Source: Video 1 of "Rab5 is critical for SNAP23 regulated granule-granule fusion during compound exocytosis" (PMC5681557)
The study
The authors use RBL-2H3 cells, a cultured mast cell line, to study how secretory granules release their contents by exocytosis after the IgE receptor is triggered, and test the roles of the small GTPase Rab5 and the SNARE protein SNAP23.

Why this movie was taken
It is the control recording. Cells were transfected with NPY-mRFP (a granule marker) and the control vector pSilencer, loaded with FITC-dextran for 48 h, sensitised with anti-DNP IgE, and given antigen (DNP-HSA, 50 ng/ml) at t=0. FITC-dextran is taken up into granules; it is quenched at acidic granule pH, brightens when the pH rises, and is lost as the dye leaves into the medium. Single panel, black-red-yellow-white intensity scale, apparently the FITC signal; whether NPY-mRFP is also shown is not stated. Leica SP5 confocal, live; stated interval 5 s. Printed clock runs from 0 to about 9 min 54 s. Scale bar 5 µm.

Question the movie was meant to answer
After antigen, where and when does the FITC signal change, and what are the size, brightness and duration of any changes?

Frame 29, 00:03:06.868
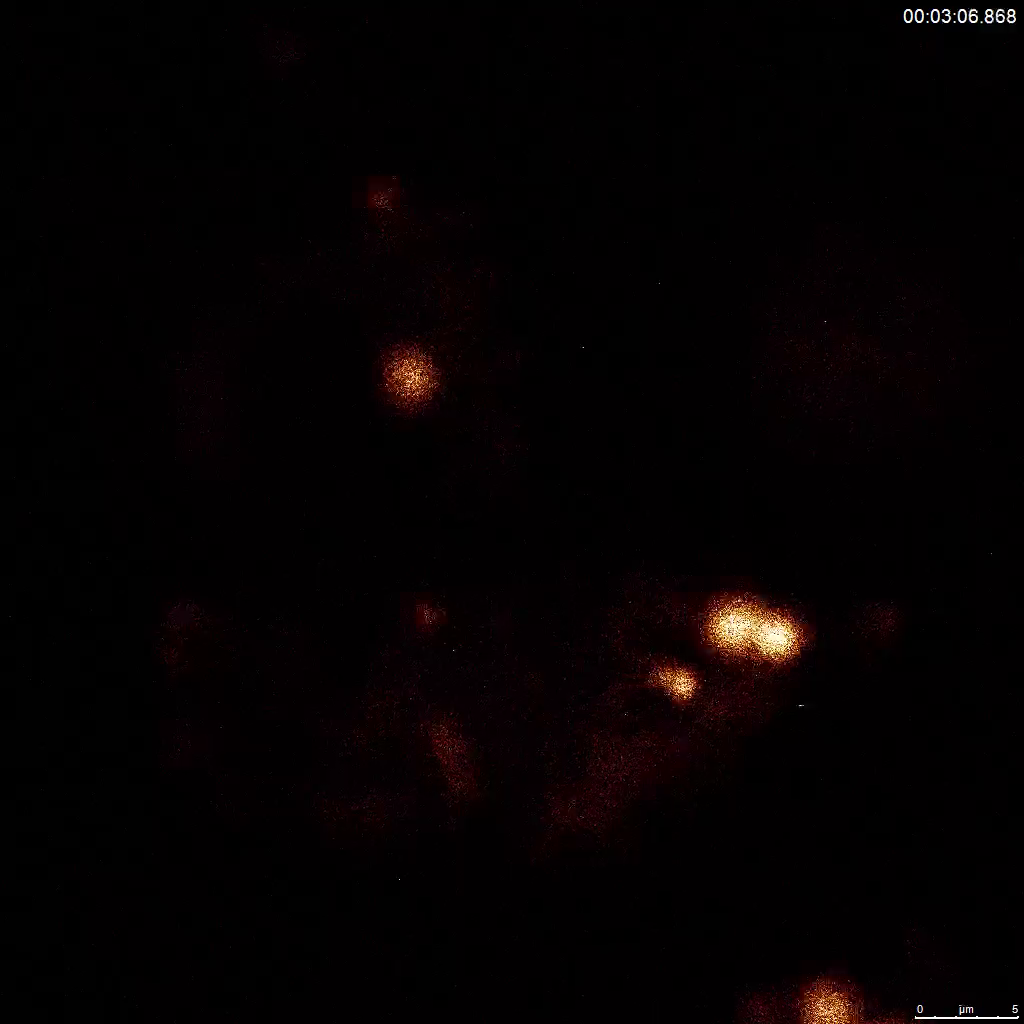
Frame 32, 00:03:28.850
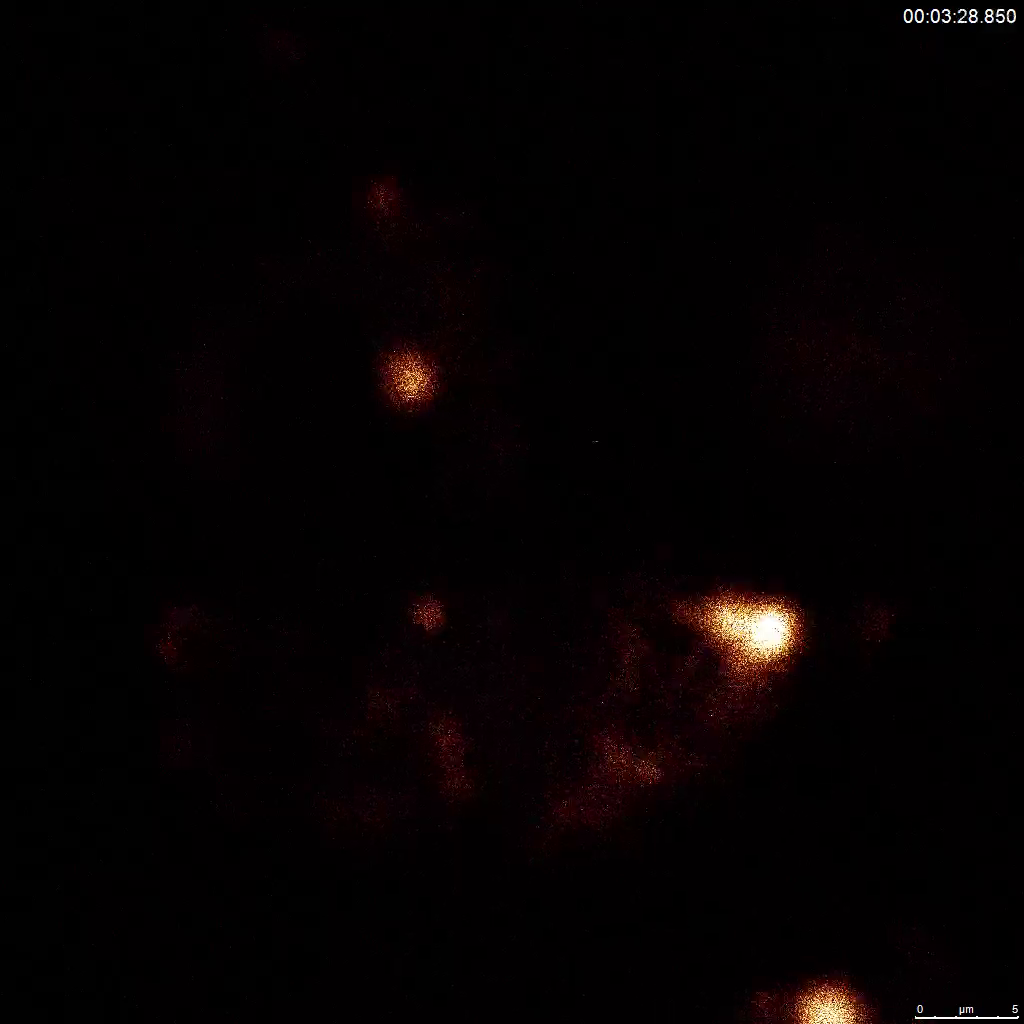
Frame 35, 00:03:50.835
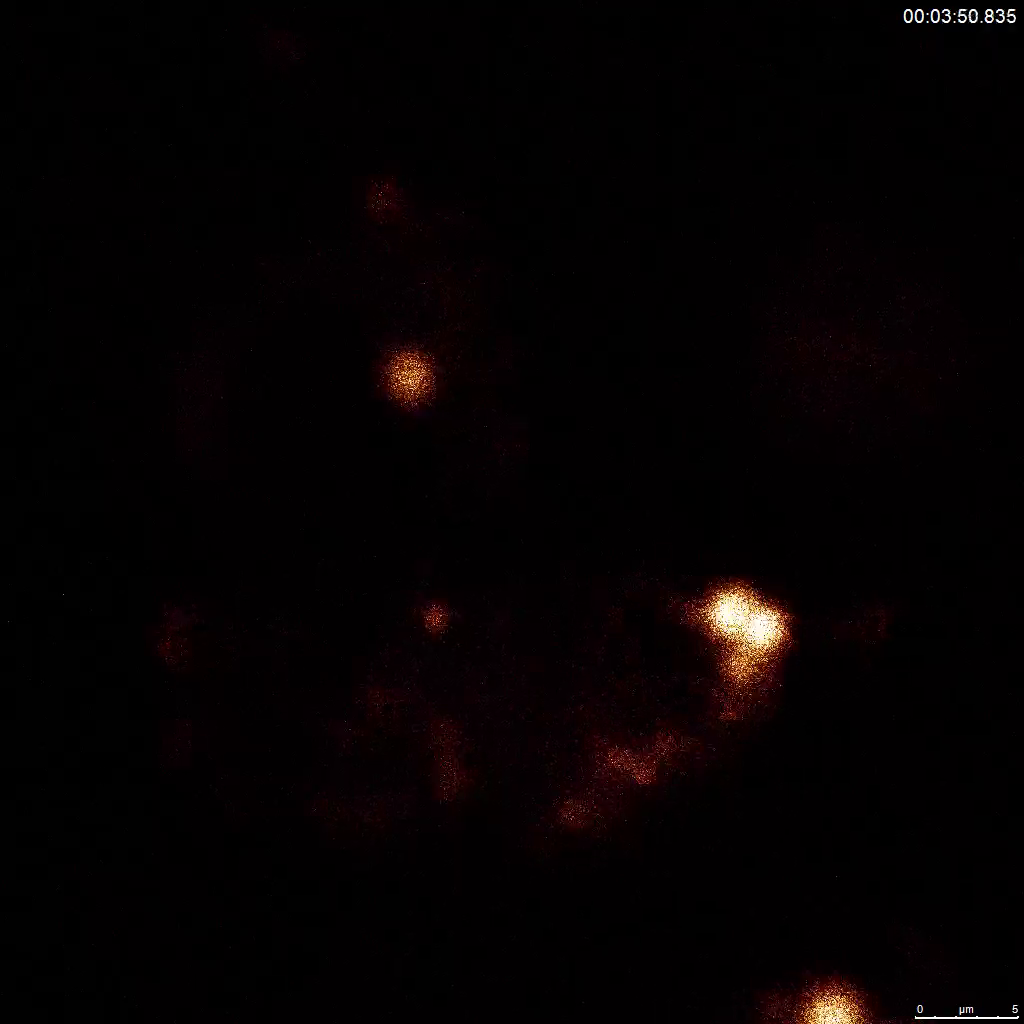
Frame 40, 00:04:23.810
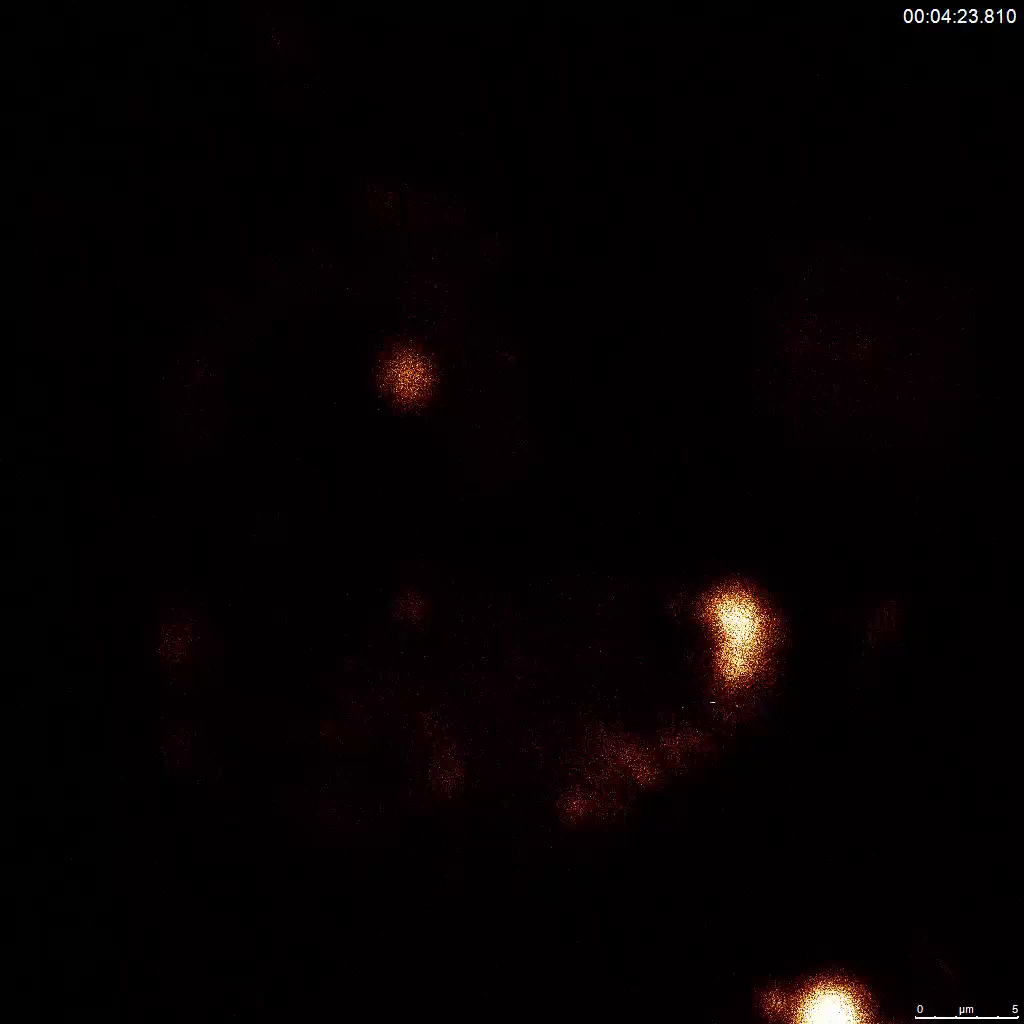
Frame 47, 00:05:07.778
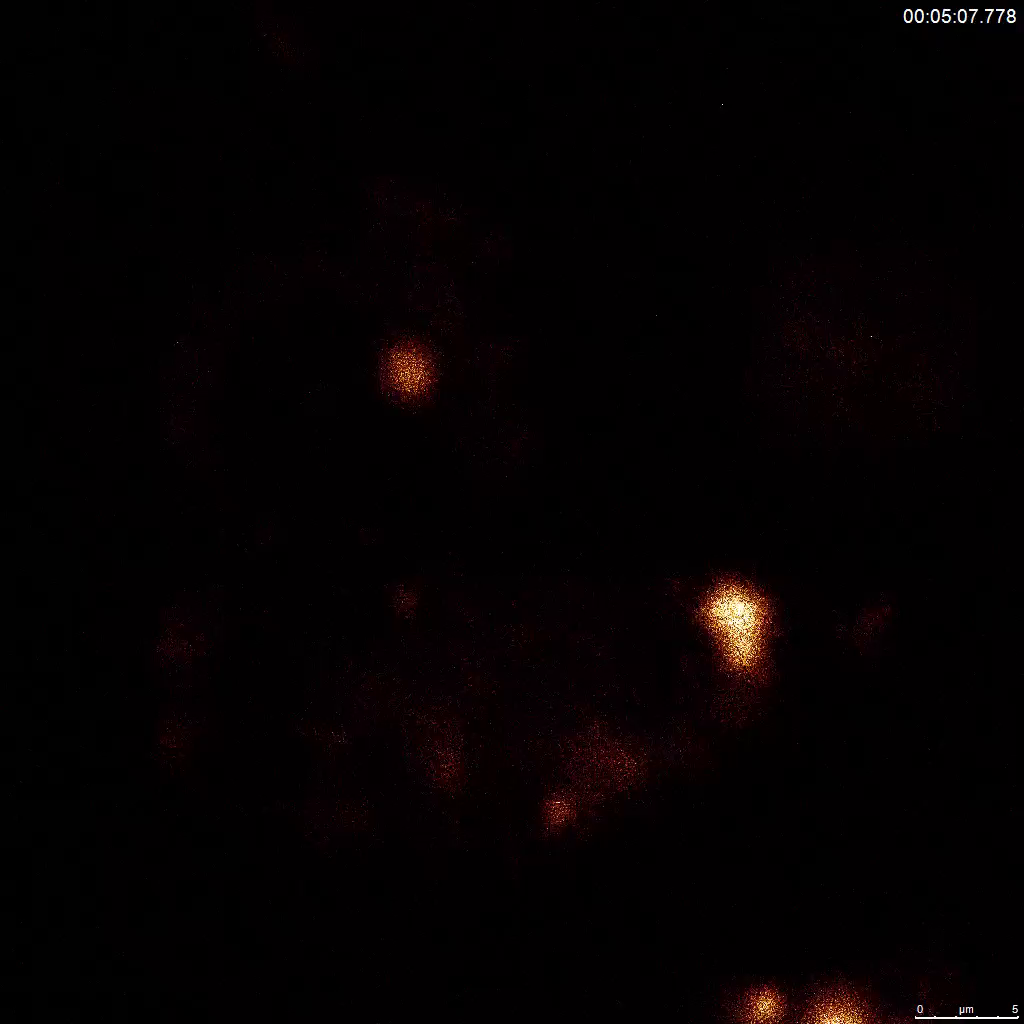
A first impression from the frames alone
A multi-lobed granule cluster stays lit for almost seven minutes and loses its dextran only in part. Seen: lobes light beside an older bright compartment from 187 s and look continuous by 264 s. The body rounds and peaks at 319 s, falls to about a fifth of that signal by 374 s, partly recovers, and is still bright at 594 s while the neighbour's compartment stays nearly steady. Inference: granules joined one after another and opened through a restricted or resealing pore, giving a persistent, partly emptied compound structure. Lobes overlapping in depth, or reacidification, could give much of the same trace.

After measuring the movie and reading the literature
Fused granule cluster dims but stays faintly lit
In one activated mast cell, granules lighting up one after another form a bright cluster that fades by about three quarters but never goes dark in the movie, ending about as bright as the compartment that was there before; the paper itself shows this cluster as its example of granules fusing before release.

The tests that would settle the mechanism (bleaching one lobe, depth stacks, a pH-insensitive cargo) cannot be run on these files, and the count is one cluster in one cell.

Mast cells can empty several granules together by fusing them to one another as well as to the cell surface. The first reader noticed a cluster at the tip of one control cell that lit lobe by lobe, dimmed, and stayed lit to the end.

The core is real. A bright compartment (A) is there at frame 1. A second lobe (B) appears beside it between 174 and 187 s, a third (C) is clear by 244-257 s, and by 264 s the outline is continuous with no separate A peak. The neighbouring cell's bright compartment does not share these rises. Two numbers need correcting. The brightest time is 209-231 s; 319 s is a later rebound of 31%. The following fall is to 28% by summed colour or 20% by the green channel. The neighbour loses 15% during that fall and about a third over 187-594 s: not steady, but too little to explain the drop.

The longevity claim is weaker than it sounds. At 594 s the cluster totals 553 units, about what A alone gave at 57-110 s (469-591). A was bright before any burst, and a single spot stays lit for minutes in Rab5-silenced Video 5. Lasting light therefore does not show a restricted or resealed pore. Of three bursts followed in this movie, two vanish. A focus change shapes the first two minutes, and from 160 s the tip retracts and A moves toward the body, so overlap remains open.

In Video 4, two of three bursts in one cell leave dim touching lobes, but these are lost by file frame 421.

The source paper already uses this cluster. Fig. 6b shows it at four times as evidence of sequential fusion and discharge; its last panel shows a residual body beside a circled dark place. The text calls such structures large yet transient. I found no description of the remainder or the rebounds. Compound fusion and dynamic pores are known elsewhere and discussed for mast cells.

My reading is sequential compound exocytosis with incomplete discharge (about 55%, inferred). The strongest rival is that the late light is mostly compartment A (about 30%). Reacidification could contribute to the dips and rebounds. What is added is a small caveat to the word transient, for one cluster.

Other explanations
1. The late glow is largely the pre-existing non-quenched compartment A, displaced and overlapped, plus transient bursts of other granules (about 30%). For: A is saturated at frame 1, its peak moves toward the body over 160-244 s, and the late total equals the pre-burst total. Against: A's separate peak vanishes between 244 and 257 s, the paper circles a dark place beside the body at 6.13 min, and the final elongated body sits at B/C. Undecided.
2. Partial reacidification after pore closure, possible for part of the 319-374 s fall and for B's halving and return (about 20%, overlapping the main reading). For: rebounds by 209 s, at 319 s and over 374-490 s are hard to get from dextran loss alone. Against: newly joining granules also give rebounds; no pH-insensitive signal is available.
3. Lobes separate in depth and only overlapping (about 20%, overlapping rival 1). Not excluded in one plane.
4. Focus or bleaching. Focus explains much of 0-150 s; it does not explain 174-374 s as a field-wide effect, since the neighbour loses only 15% in the main fall. Local z-motion of the tip is not excluded. Bleaching may account for the neighbour's slow decline.
5. Display or frame artefact: duplicated frames and saturation are present but do not create the events.

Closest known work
Nearest: PMC5681557 (opened, source): same cluster, same compound-fusion reading; it calls the structure transient and does not follow the residue. What is left as new is only the trace of this one cluster: the rebounds and the residue to 594 s.
PMC10501449 (opened passages): Drosophila salivary large vesicles; pores expand and constrict, kiss-and-run, repeated fusion of one vesicle, and consecutive fusion onto a fused vesicle forming a large blob in BAR-protein knockdowns. Its introduction states that resealed vesicles retain cargo. Same kind of behaviour; different cell and direct pore imaging.
PMC3355174 (opened passages): sequential compound exocytosis in pancreatic acini, up to five adjacent granules; extracellular dye, not dextran retention.
PMC8007931 (opened passages): mast cell review; compound and kiss-and-run fusion established in mast cells; does not show this case.

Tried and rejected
Dextran halo outside the cluster during the 319-374 s fall: none seen, no positive control. Treating the 0-187 s rise of A as biology: rejected, the neighbour blurs and resharpens in parallel. Using Rab5-silenced Video 5 as a clean negative: it lacks multi-lobed bursts, but its single persistent spot shows persistence alone is not diagnostic, and its early dimming and recovery was not resolved from focus. Using Video 4 as a lasting repeat: narrowed, because 1 of 3 bursts leaves nothing and the residues are gone by file frame 421. Fixed-box traces in Videos 3 and 4 were too dim or mixed to time events. Searches did not return the original RBL FITC-dextran and degranulation-mode papers.

